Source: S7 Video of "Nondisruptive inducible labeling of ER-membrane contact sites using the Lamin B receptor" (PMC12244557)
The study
The authors tag ER proteins with FKBP-GFP and put an FRB-tagged anchor protein on another membrane in cultured human cells. Rapamycin makes FKBP and FRB bind each other. They compare how different ER proteins behave when this is done in interphase or mitotic cells.

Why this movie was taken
It is the live recording for one ER protein, Sec61β, with an anchor on mitochondria, for comparison with another ER protein. It shows a mitotic HCT116 cell transiently co-expressing FKBP-GFP-Sec61β (ER; left panel, green in merge) and MitoTrap, Mito-mCherry-FRB (mitochondria; middle panel, magenta in merge). The right panel is the merge, with DNA stained by SiR-DNA (blue). Rapamycin (200 nM) is added between the first and second frame. The two boxed regions are enlarged 2× in the corner insets. There are 6 frames; the printed clock (mm:ss) runs from 00:00 to 13:00. Scale bar 5 µm.

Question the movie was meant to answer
Does the distribution of the ER protein relative to the mitochondria change after rapamycin, and if so how, where and over what time?

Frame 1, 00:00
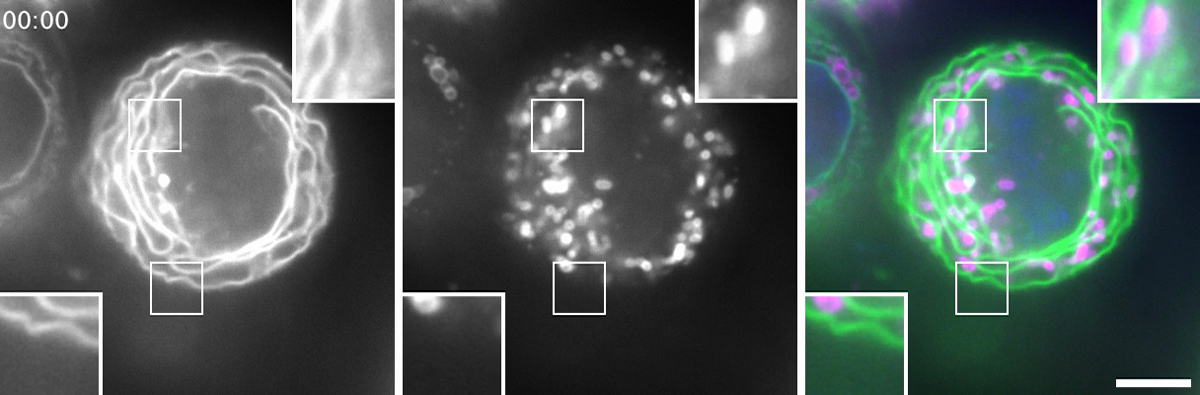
This HCT116 cell is in mitosis. Its nuclear envelope is gone as a separate shell, and its ER has been reorganised into long, curved cisternae nested around the region of the spindle and chromosomes. Sec61β is a small tail-anchored protein spread through ER membrane, and here FKBP-GFP-Sec61β traces those cisternae as continuous, mostly even lines, seen edge-on in section. Mitochondria carrying MitoTrap are short, separate bodies, some already resolved as rings, as expected for an outer-membrane anchor. Most lie between the ER layers, but several sit inside the innermost cisterna on one side, and the centre is nearly free of them. In other mitotic human cells an ellipsoid zone around the spindle excludes ER and mitochondria (PMC9066052). SiR-DNA is faint but already marks one elongated, lumpy chromosome mass about 11 by 5 µm, so the cell is probably in prometaphase.

Rapamycin will bridge FKBP on the ER to FRB on the mitochondrial surface. Sec61β is expected to diffuse freely in the ER membrane, so it could be captured where the two organelles already touch, and the bridges could then zip more ER onto the mitochondria. The alternative is that it stays spread through the ER.

This frame is the state before the drug. In the upper boxed region mitochondria sit beside ER without obvious Sec61β enrichment around them, and the lower box has mostly peripheral cisternae. A few bright Sec61β blobs beside the central region, close to mitochondria, already exist. They are possibly overexpression aggregates and should not be counted as a response.

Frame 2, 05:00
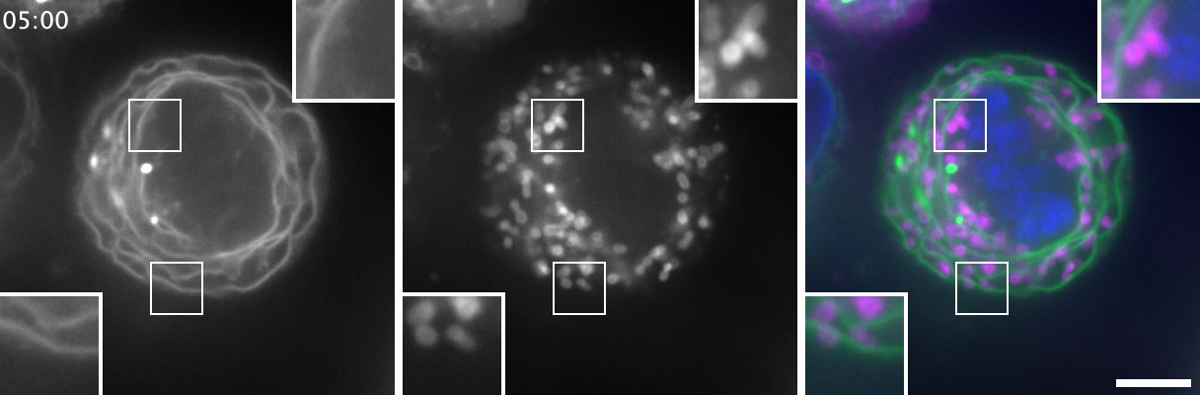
By 05:00, the first frame after rapamycin, Sec61β still runs along the ER cisternae and has not visibly gathered on mitochondria. In the upper box a cluster of mitochondria sits just inside a cisterna with no Sec61β coat. In the lower box mitochondria now lie among the cisternae, which stay even beside them. Across the cell Sec61β and MitoTrap remain on separate structures, so proximity alone has not produced visible capture.

The drug went in at an unstated moment within this five-minute gap, so the cell's real exposure could be short. Another recording of this study, LBR with a plasma-membrane anchor and the same five-minute gap, also shows no response at 05:00, whereas LBR with MitoTrap forms spots on mitochondria within tens of seconds of addition. Late drug arrival is therefore at least as likely as a shortage of contacts close enough to bridge.

The ER is dimmer throughout, without a matching gain on mitochondria, so bleaching or a focus change is likelier than relocation. The bright Sec61β blobs persist, with others among the outer cisternae; they mostly lack MitoTrap, which favours aggregates over captured ER.

The chromosomes stand out better, probably through dye uptake, but form the same elongated, irregular mass inside the ER shell, consistent with prometaphase.

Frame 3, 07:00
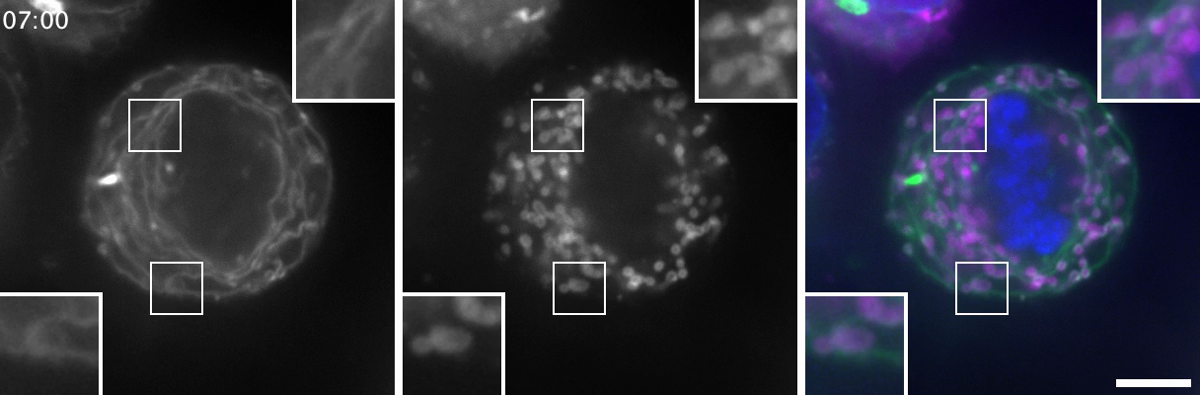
Sec61β capture has begun, and it begins at the cell periphery. Several mitochondria near the cell edge now carry small, bright Sec61β rings and caps that match their MitoTrap outlines, where the edge cisternae were smooth at 05:00. Most Sec61β still spreads through the ER, and the long cisternae persist around the spindle region. Mitochondria deeper in the cell have little coat: the upper box shows only thin ER strands running between clustered mitochondria, and in the lower box a cisterna bends around them as a faint curve.

This fits rapamycin bridges zipping ER membrane along mitochondria from existing contacts. The ring-for-ring match makes ordinary cisternal remodelling or a new focal plane an unlikely explanation at the edge, though either could account for the fainter changes in the boxes. Why outer mitochondria go first is not shown; they may lie closer to ER, or rapamycin may reach them slightly earlier.

The chromosomes form a slightly narrower, straighter band of unchanged area, about 11.5 by 4 µm. That may be early alignment or a small tilt of the mass. The bright Sec61β blobs have changed position or left focus, consistent with mobile aggregates.

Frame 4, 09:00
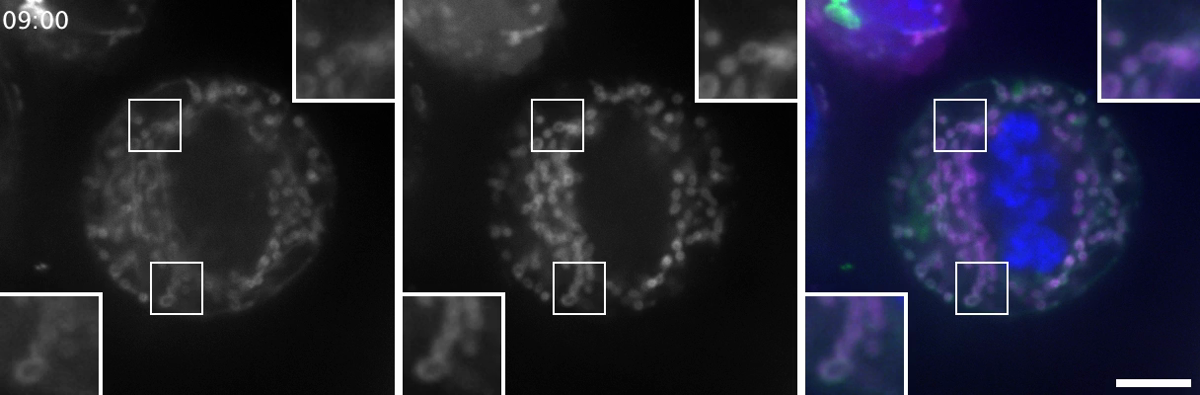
Sec61β is now mainly on the mitochondria, as the capture that started at the edge extends through the cytoplasm. GFP that mostly traced long cisternae at 07:00 now forms small rings matching MitoTrap rings in both boxes and across the cell, while faint cisternal arcs remain, mainly near the cell edge, with some hazy layered signal among the inner mitochondria. Bleed-through is unlikely, since brighter MitoTrap gave no such rings earlier. The cell has also shifted by about 1 µm, so the boxes do not hold the same mitochondria as before. A neighbouring interphase cell, only partly in view, now has Sec61β on its mitochondria while its nuclear-envelope signal has weakened, so the response is not confined to mitosis.

Sec61β is membrane-anchored, so the ER has probably been drawn around the mitochondria: each bridge brings neighbouring membrane into range, and freely diffusing Sec61β can be trapped there. In mitotic HCT116 cells with a plasma-membrane anchor, pulling FKBP-GFP-Sec61β moved the ER itself, since calnexin and KDEL proteins followed (PMC9066052). Whether that holds for MitoTrap is not tested here, as there is no second ER marker.

Outer mitochondria carry about twice as much Sec61β relative to MitoTrap as deeper ones, so the inner ones lag. The crowded chains beside the chromosomes could reflect tethering through shared ER or simply overlap within the section.

The chromosomes form a lumpy, elongated band with gaps, without anaphase separation.

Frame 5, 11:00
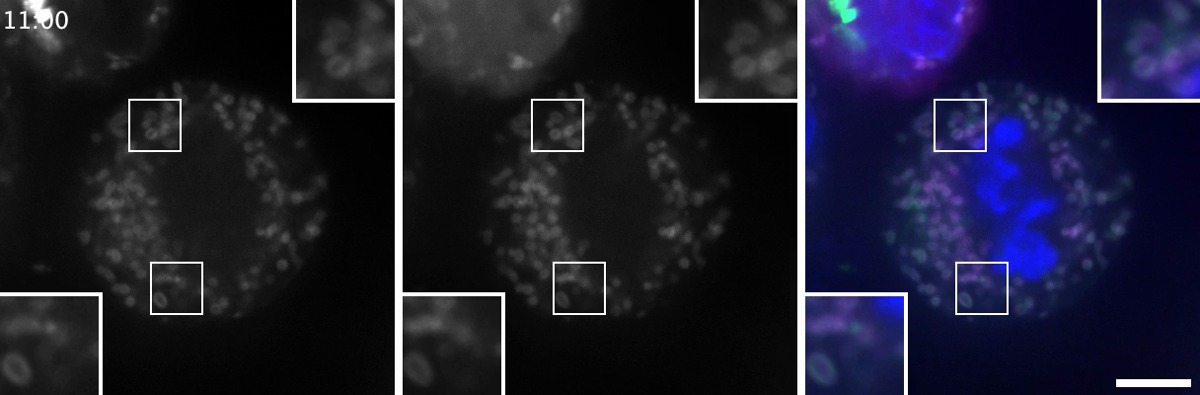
Sec61β capture is now close to complete: most of the free ER pool seems to have gone onto the mitochondria. The cisternal arcs that still lined the cell edge at 09:00 are no longer distinguishable, and nearly all remaining structured GFP forms rings or ovals matching MitoTrap, including the rosette in the upper box and the oval in the lower one. Both signals are dimmer, so bleaching or a focus shift may hide some faint ER, but peripheral mitochondria remain resolved with their Sec61β coats.

Mitochondria have gained Sec61β relative to MitoTrap at all depths, and the inner ones, which lagged at 09:00, have gained proportionally more. Whole-cell GFP and MitoTrap faded equally over this interval, so the gain is better explained by continued transfer than by bleaching. This suggests that capture spread inward as ER membrane or diffusing Sec61β reached them, with the outer ones still relatively richer.

The inner chains have loosened into more separate mitochondria, which argues against firm tethering through shared ER. The chromosome mass keeps its length but now shows projecting arms and wider gaps, through chromosome movement or a different focal plane. Prometaphase still fits, and anaphase has not begun.

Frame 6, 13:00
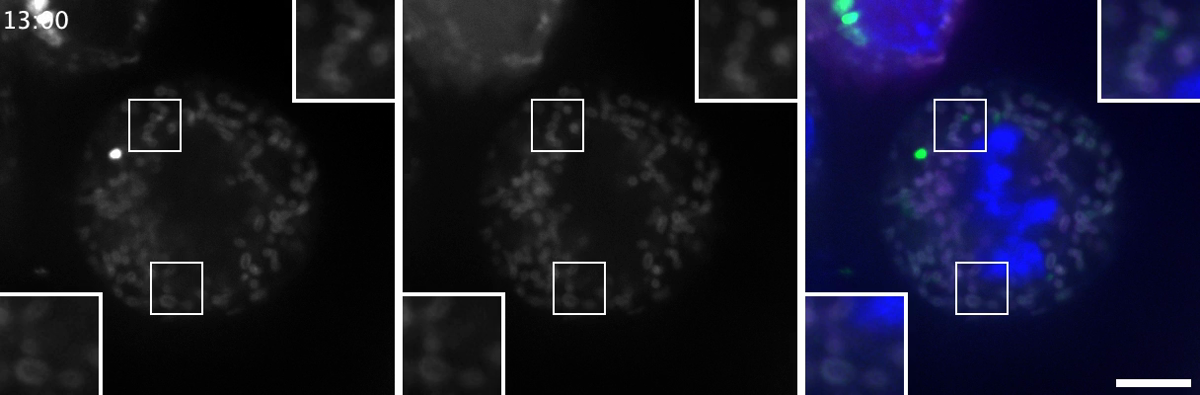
Sec61β relocation has reached a plateau: the protein remains on mitochondria, and no cisternal network has returned. Nearly every resolvable GFP ring or oval still matches MitoTrap. In the upper box the rosette has given way to a short row of mitochondria, also Sec61β-positive, while the lower box again holds coated ovals. The coats thus persist as mitochondria rearrange or pass through focus, as expected from FKBP–rapamycin–FRB bridges, which are known to be very stable. Both signals keep fading together, which suggests bleaching rather than release.

Mitochondria nearest the chromosomes remain relatively richer in MitoTrap, so the inward spread I proposed at 11:00 has not evened out the coats; their access to ER may be limited.

A very bright Sec61β blob has appeared near the cell edge without MitoTrap, probably an aggregate entering focus rather than captured ER.

The chromosomes keep their irregular, armed shape, which supports prometaphase; the cell has not entered anaphase.

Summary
In this mitotic HCT116 cell, the ER forms nested cisternae around the spindle region, with mitochondria mostly lying between them. At 00:00 FKBP-GFP-Sec61β traces the cisternae evenly. Rapamycin bridges FKBP to the FRB on mitochondria, but at 05:00 Sec61β still lines the cisternae and spares adjacent mitochondria. Capture is first clear at 07:00, when mitochondria near the cell edge carry Sec61β rings. By 09:00 most Sec61β forms rings matching MitoTrap, with weak cisternal arcs left near the cell edge. By 11:00 those arcs are no longer distinguishable and the inner mitochondria, which lagged, have gained Sec61β; at 13:00 the coats persist.

From 07:00 to 11:00 Sec61β builds up on mitochondria in fairly even steps and from the outside inward. This fits zippering, in which early bridges bring more membrane into range and diffusing Sec61β is trapped, but the movie does not show the mechanism. With a plasma-membrane anchor, FKBP-GFP-Sec61β pulled the ER itself in mitotic HCT116 cells (PMC9066052), which makes wrapping by ER membrane likely here. Without a second ER marker it is unproven. The chromosomes stay an elongated, irregular mass of similar size, probably in prometaphase, and do not enter anaphase; their brightening is probably dye uptake.

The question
Yes. After rapamycin, Sec61β moves from the cisternal network to the mitochondria. It outlines whole mitochondria throughout the cytoplasm rather than marking a few discrete patches, so the final pattern does not look like selective labelling of pre-existing contact sites. In another recording of this study, LBR with the same anchor gathers instead into small bright spots on mitochondria. Frames 00:00 and 05:00 show the starting distribution, 07:00 the onset at the edge, 09:00 the spread through the cell, and 11:00–13:00 near completion and a plateau.

The movie answers whether and where clearly, but how and when only partly. The drug was added at an unstated time within the first five minutes, and LBR recorded with the same gap and a plasma-membrane anchor also shows nothing until 07:00, so the delay cannot be assigned to Sec61β. Two-minute sampling, fading and focus changes blur the kinetics and could hide residual ER. This is one mitotic cell, with no drug-free control in the movie.

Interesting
1. Mitochondria stay out of the chromosome region at 09:00–11:00, although the Sec61β-marked envelope around it has gone. Some already sat inside that envelope at 00:00–05:00, so it was probably not the only barrier. The spindle may exclude them, or Sec61β-poor cisternae may remain. I am fairly sure of the pattern but not the cause. A luminal ER marker, a tubulin marker and nocodazole would help separate these.

2. Mitochondria deep in the cell acquire Sec61β later than those near the edge, and those nearest the chromosomes remain richer in MitoTrap relative to Sec61β. Inner mitochondria may reach less ER, or may carry more anchor. I am moderately sure, as focus and overlapping organelles affect the ratio. Ratio imaging in 3D, with electron microscopy of ER wrapping, would test it.

3. A neighbouring interphase cell, partly in view, also gains Sec61β on its mitochondria by 09:00 while its nuclear-envelope signal weakens. Capture may therefore draw Sec61β even from the nuclear envelope, which is continuous with the ER. My confidence is low, because the cell is cut off and leaves focus. Whole interphase cells with an independent nuclear-envelope marker would test this.

